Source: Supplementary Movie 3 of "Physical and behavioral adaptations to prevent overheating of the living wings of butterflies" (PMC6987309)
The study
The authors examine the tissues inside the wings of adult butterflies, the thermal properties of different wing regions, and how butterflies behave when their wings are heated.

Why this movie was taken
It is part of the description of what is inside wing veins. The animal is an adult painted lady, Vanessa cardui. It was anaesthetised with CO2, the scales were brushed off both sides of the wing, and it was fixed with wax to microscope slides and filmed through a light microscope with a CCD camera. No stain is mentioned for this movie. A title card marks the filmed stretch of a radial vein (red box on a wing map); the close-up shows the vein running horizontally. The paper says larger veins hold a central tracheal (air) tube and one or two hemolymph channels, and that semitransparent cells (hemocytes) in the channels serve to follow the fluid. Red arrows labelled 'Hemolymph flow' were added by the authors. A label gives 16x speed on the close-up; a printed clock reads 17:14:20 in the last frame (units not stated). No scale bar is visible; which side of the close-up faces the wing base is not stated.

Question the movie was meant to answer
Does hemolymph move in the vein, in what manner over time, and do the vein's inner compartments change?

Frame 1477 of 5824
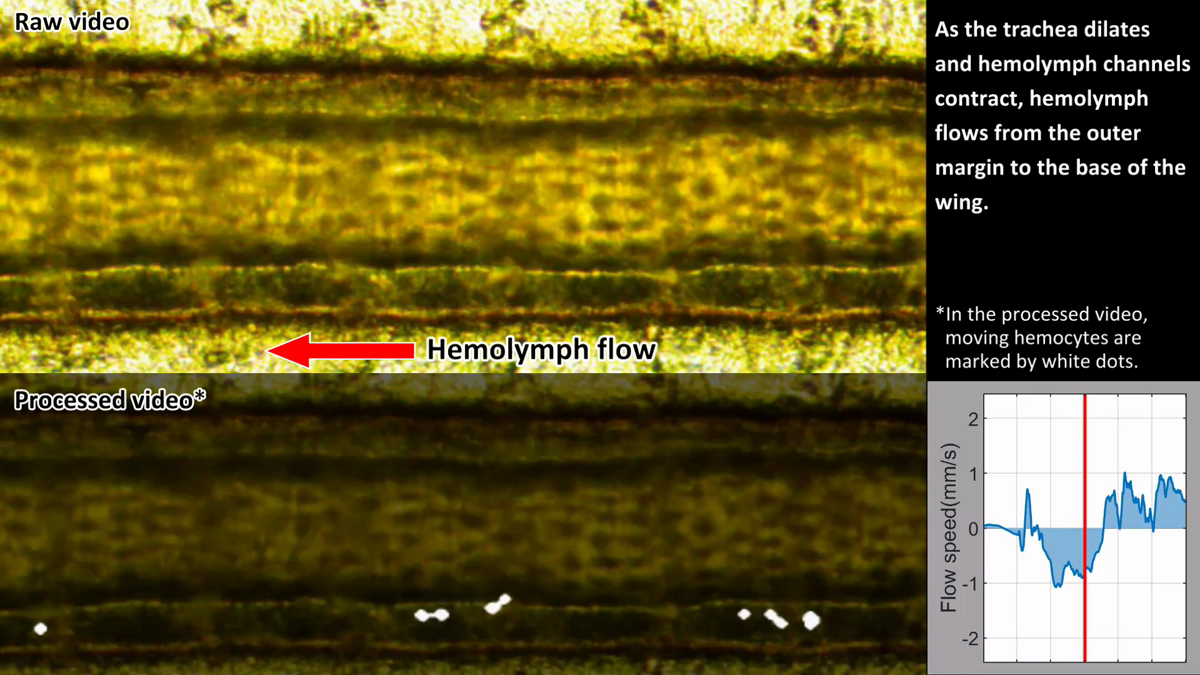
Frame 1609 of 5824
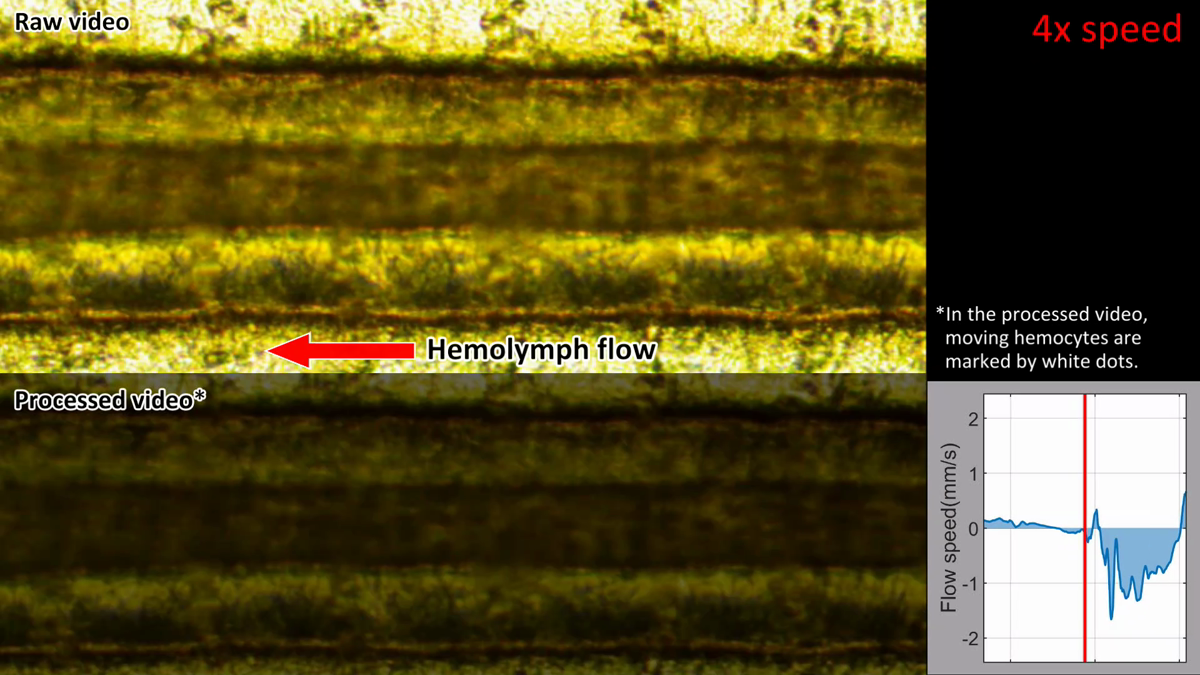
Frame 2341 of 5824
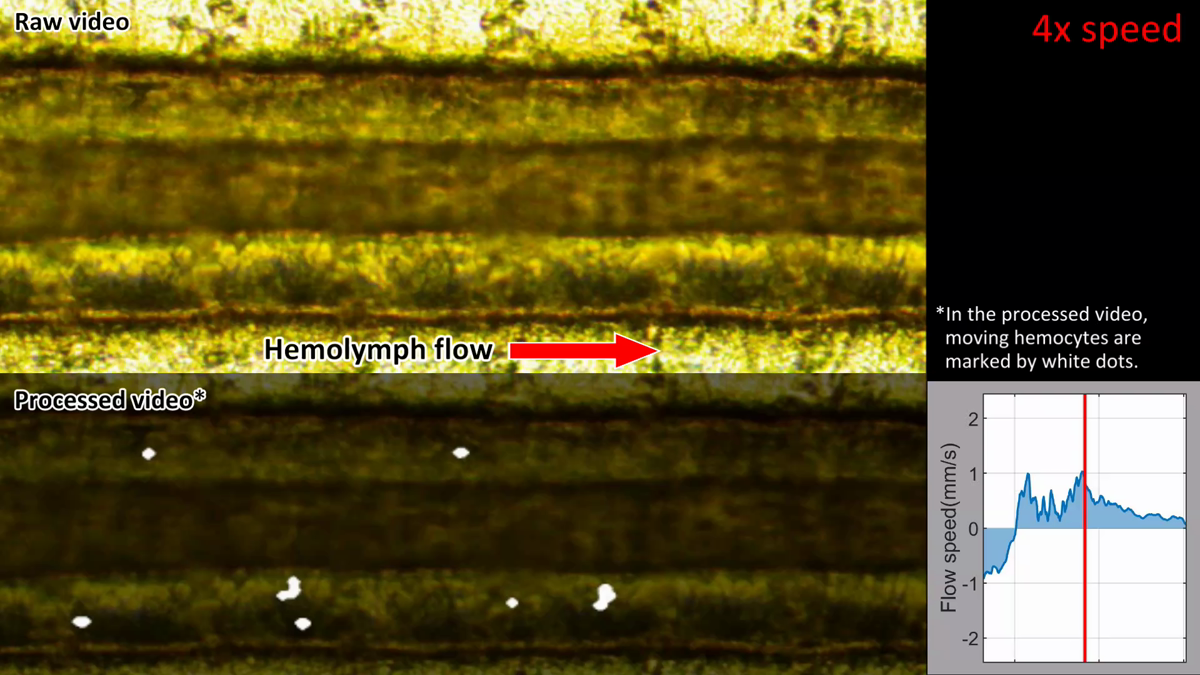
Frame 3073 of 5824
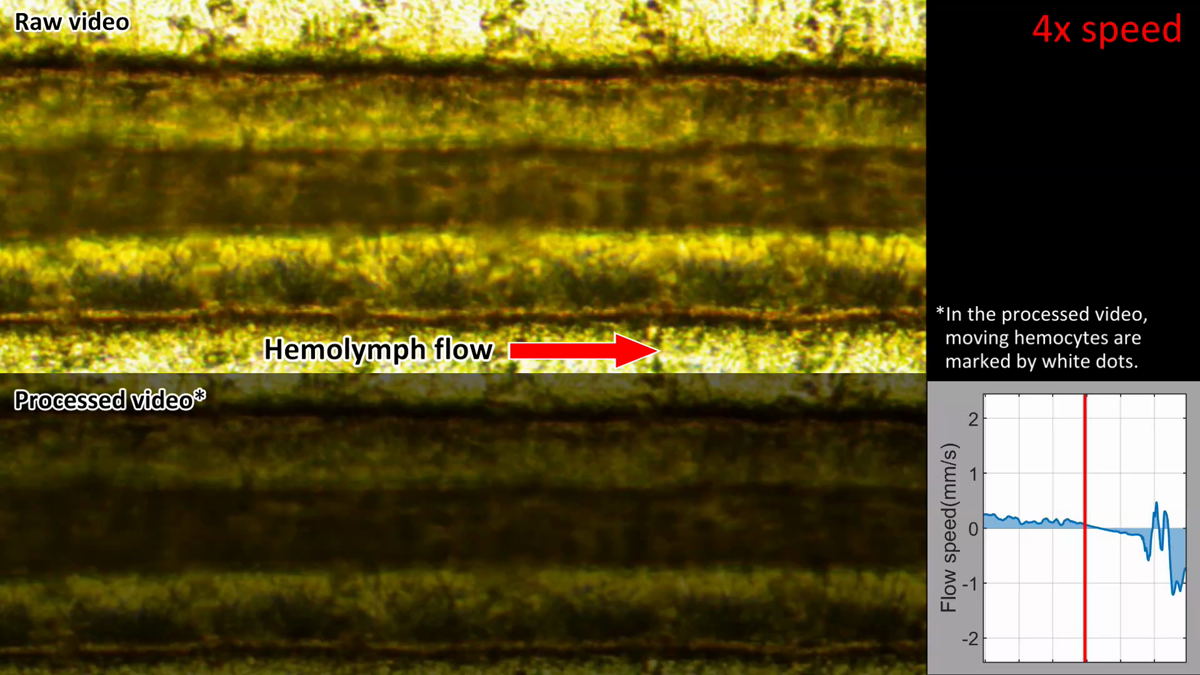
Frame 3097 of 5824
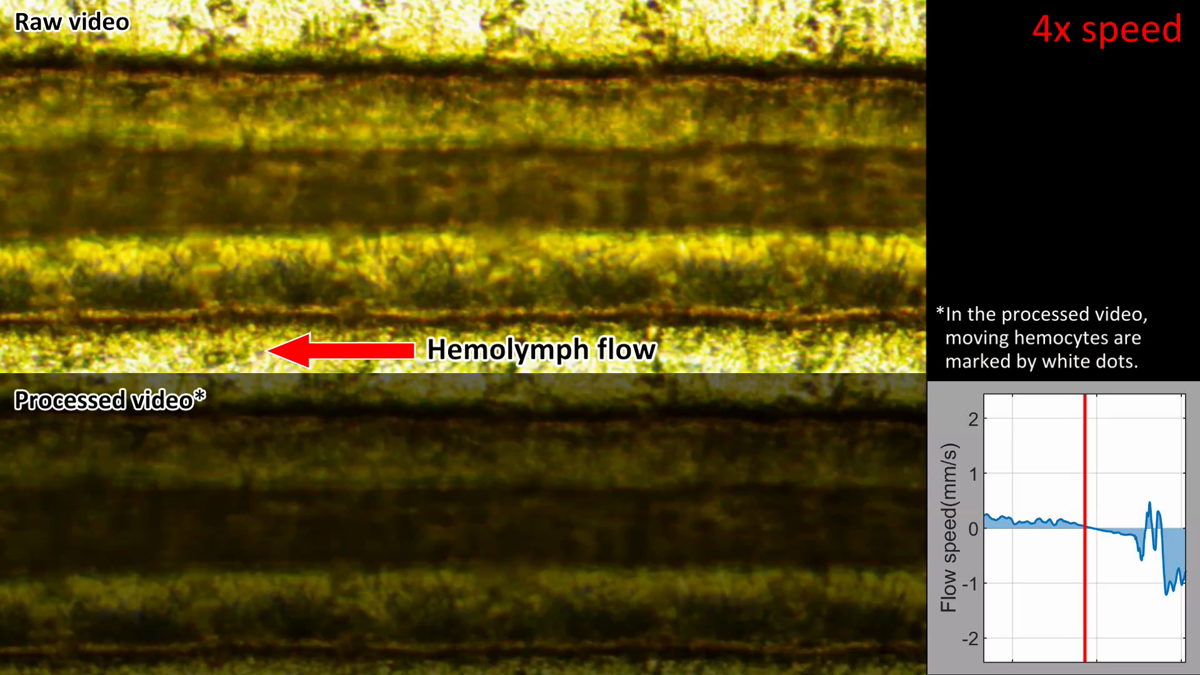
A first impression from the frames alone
The trachea starts to swell while hemolymph still surges briefly toward the wing margin. Seen: at frame 1663 the trachea is already wider and brighter than at frame 1609, yet the cursor sits on a brief outward spike of about +0.3 mm/s. Sustained basal outflow comes afterwards. The next cycle has two such outward spikes before strong outflow, and the trachea is fully wide by frame 3493. Inference: the stated rule (trachea dilates, so fluid goes to the base) fails for these seconds. If inflation starts nearer the base and spreads outward, proximal swelling would first push hemolymph toward the margin. Inflation would then be a travelling wave, not a uniform swelling. A few wing-heart or heart strokes during a switch of pump direction could also make the spikes.

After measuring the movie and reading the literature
Wing air tube swells before blood drains inward
In one painted lady, the air tube in a wing vein was already more than half swollen while the authors' own trace still read brief outward blood flow (2 of 2 swellings filmed), and the main flow followed the local width change by roughly 15-25 seconds in 4 of 4 swellings and collapses, where the paper reports no delay.

Two limits come first. Outward motion at the spikes rests on the authors' trace: I could not confirm it, and one dot test in cycle 2 favoured the opposite sign. The cause of the lag is untested, because the movie shows one short stretch of one vein in one animal.

When a painted lady empties its wing veins, the paper says, the air tube swells and hemolymph is drawn to the base. Here the order is less simple. In 2 of 2 emptyings filmed at 4x, the trachea swells fastest at frames 1631 and 3351. The trace then turns outward for a few seconds (+0.25 mm/s; +0.33 and +0.25) before strong basal flow. The trachea is then 58-88% swollen and does not shrink back. A third onset shows +0.6 mm/s on the trace alone. The first reader's observation is confirmed as a statement about trace and trachea.

A lag is the firmer result. Flow trails local width by 20-24 s in 2 of 2 swellings and 16-18 s in 2 of 2 collapses. Transition-by-transition correlation gives 15-17 s in three; the fourth hit the edge of the scan. A displaced cursor is unlikely. Hemocyte displacement follows it at 1x, and in the 4x section the dot count fits speed best at zero offset overall (r=0.69) and within about 3 s at the second onset (r=0.94). Two filling windows peaked at +7 and +17 s, broadly, which counts somewhat against this.

Continuity suggests a reading: flow at one point reports volume change in everything distal, so swelling and collapse may progress from base to tip. This is inference. No front was resolved within 0.7 mm, and exchange with other veins could also delay flow.

The spikes support such a wave weakly. Two alternating spikes during one monotonic swelling do not suit a single front. Comparable swings in all four fast phases suit body-pump pulses, though no period emerged. Tracking error remains open.

The paper states zero lag in nine animals, and its scatter plot lacks points joining clear narrowing with outward flow. Fig. 1g shows no onset surge, though outward flow tails on after width levels off. The nearest opened papers describe tidal flow and brief reversals in grasshopper wings, but not this lag in the passages read. Wasserthal's originals could not be read. Filming two points along the vein would decide.

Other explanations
Spikes from base-first swelling pushing fluid outward (first reader's wave): about 25%. For: 3 of 3 spikes measurable against width (one in cycle 1, two in cycle 2) fall while the trachea is still swelling. Against: cycle 2 reverses twice (+0.33, -0.29, +0.25) during one monotonic swelling.
Tracking error by the authors' software as walls move: about 30%. For: 0-9 dots per frame; sign at the spikes unconfirmed, one scale opposite. Against: same motif in 3 of 3 onsets.
Trace misaligned by many seconds: about 5%. Against: checks and the 4x dot-count test. For: two filling windows peak at +6.7 and +16.7 s; a correction of that sign would shorten the lag.
Lag from exchange with other veins, wall compliance or a circuit through the wing: about 30%; nothing here separates these from a wave.
Trachea shrinking back during the spikes: excluded in 2 of 2 cycles.

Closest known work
Nearest opened: PMC6987309 (source). Same species, tidal rule and vein type; it claims zero lag. Left as new: the 15-24 s lag and the outward trace spikes at emptying onset, in one animal.
PMC8444497 (opened in part): tidal flow in Lepidoptera, citing Wasserthal on Attacus atlas (tracheal/hemolymph antagonism) and heartbeat reversal; no lag or onset surge in the passages read.
PMC10036482 (opened in part): grasshopper wing flow that stops or briefly reverses (0.21-0.81 Hz), tracheae compressed by pulses and expanding on reversal. Similar brief reversals, so a spike alone is of a known kind; no lag in the passages read.
PMC2944847 (abstract only): mosquito heart reversal and abdominal contractions.
Wasserthal 1976-1983, the likeliest prior reports, could not be read.

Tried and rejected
Within-field front: spread at most about 0.4 s by brightness, pattern reverses on collapse; upper-border timing was noisier (up to about 1.5 s). Dot tracking through the spikes: kept frames are 1.33 s apart, inconclusive, one opposite result. First scale (1500 px/mm) misled the 4x lag scan; 1x calibration is about 1360 px/mm, the 4x slow parts fit somewhat less, an unresolved mismatch. Regular pulse period: none found. 16x section: about 10 s per kept frame, too coarse; its clock implies about 32x at 30 fps, so its label looks inconsistent. Intermediate frames unavailable.

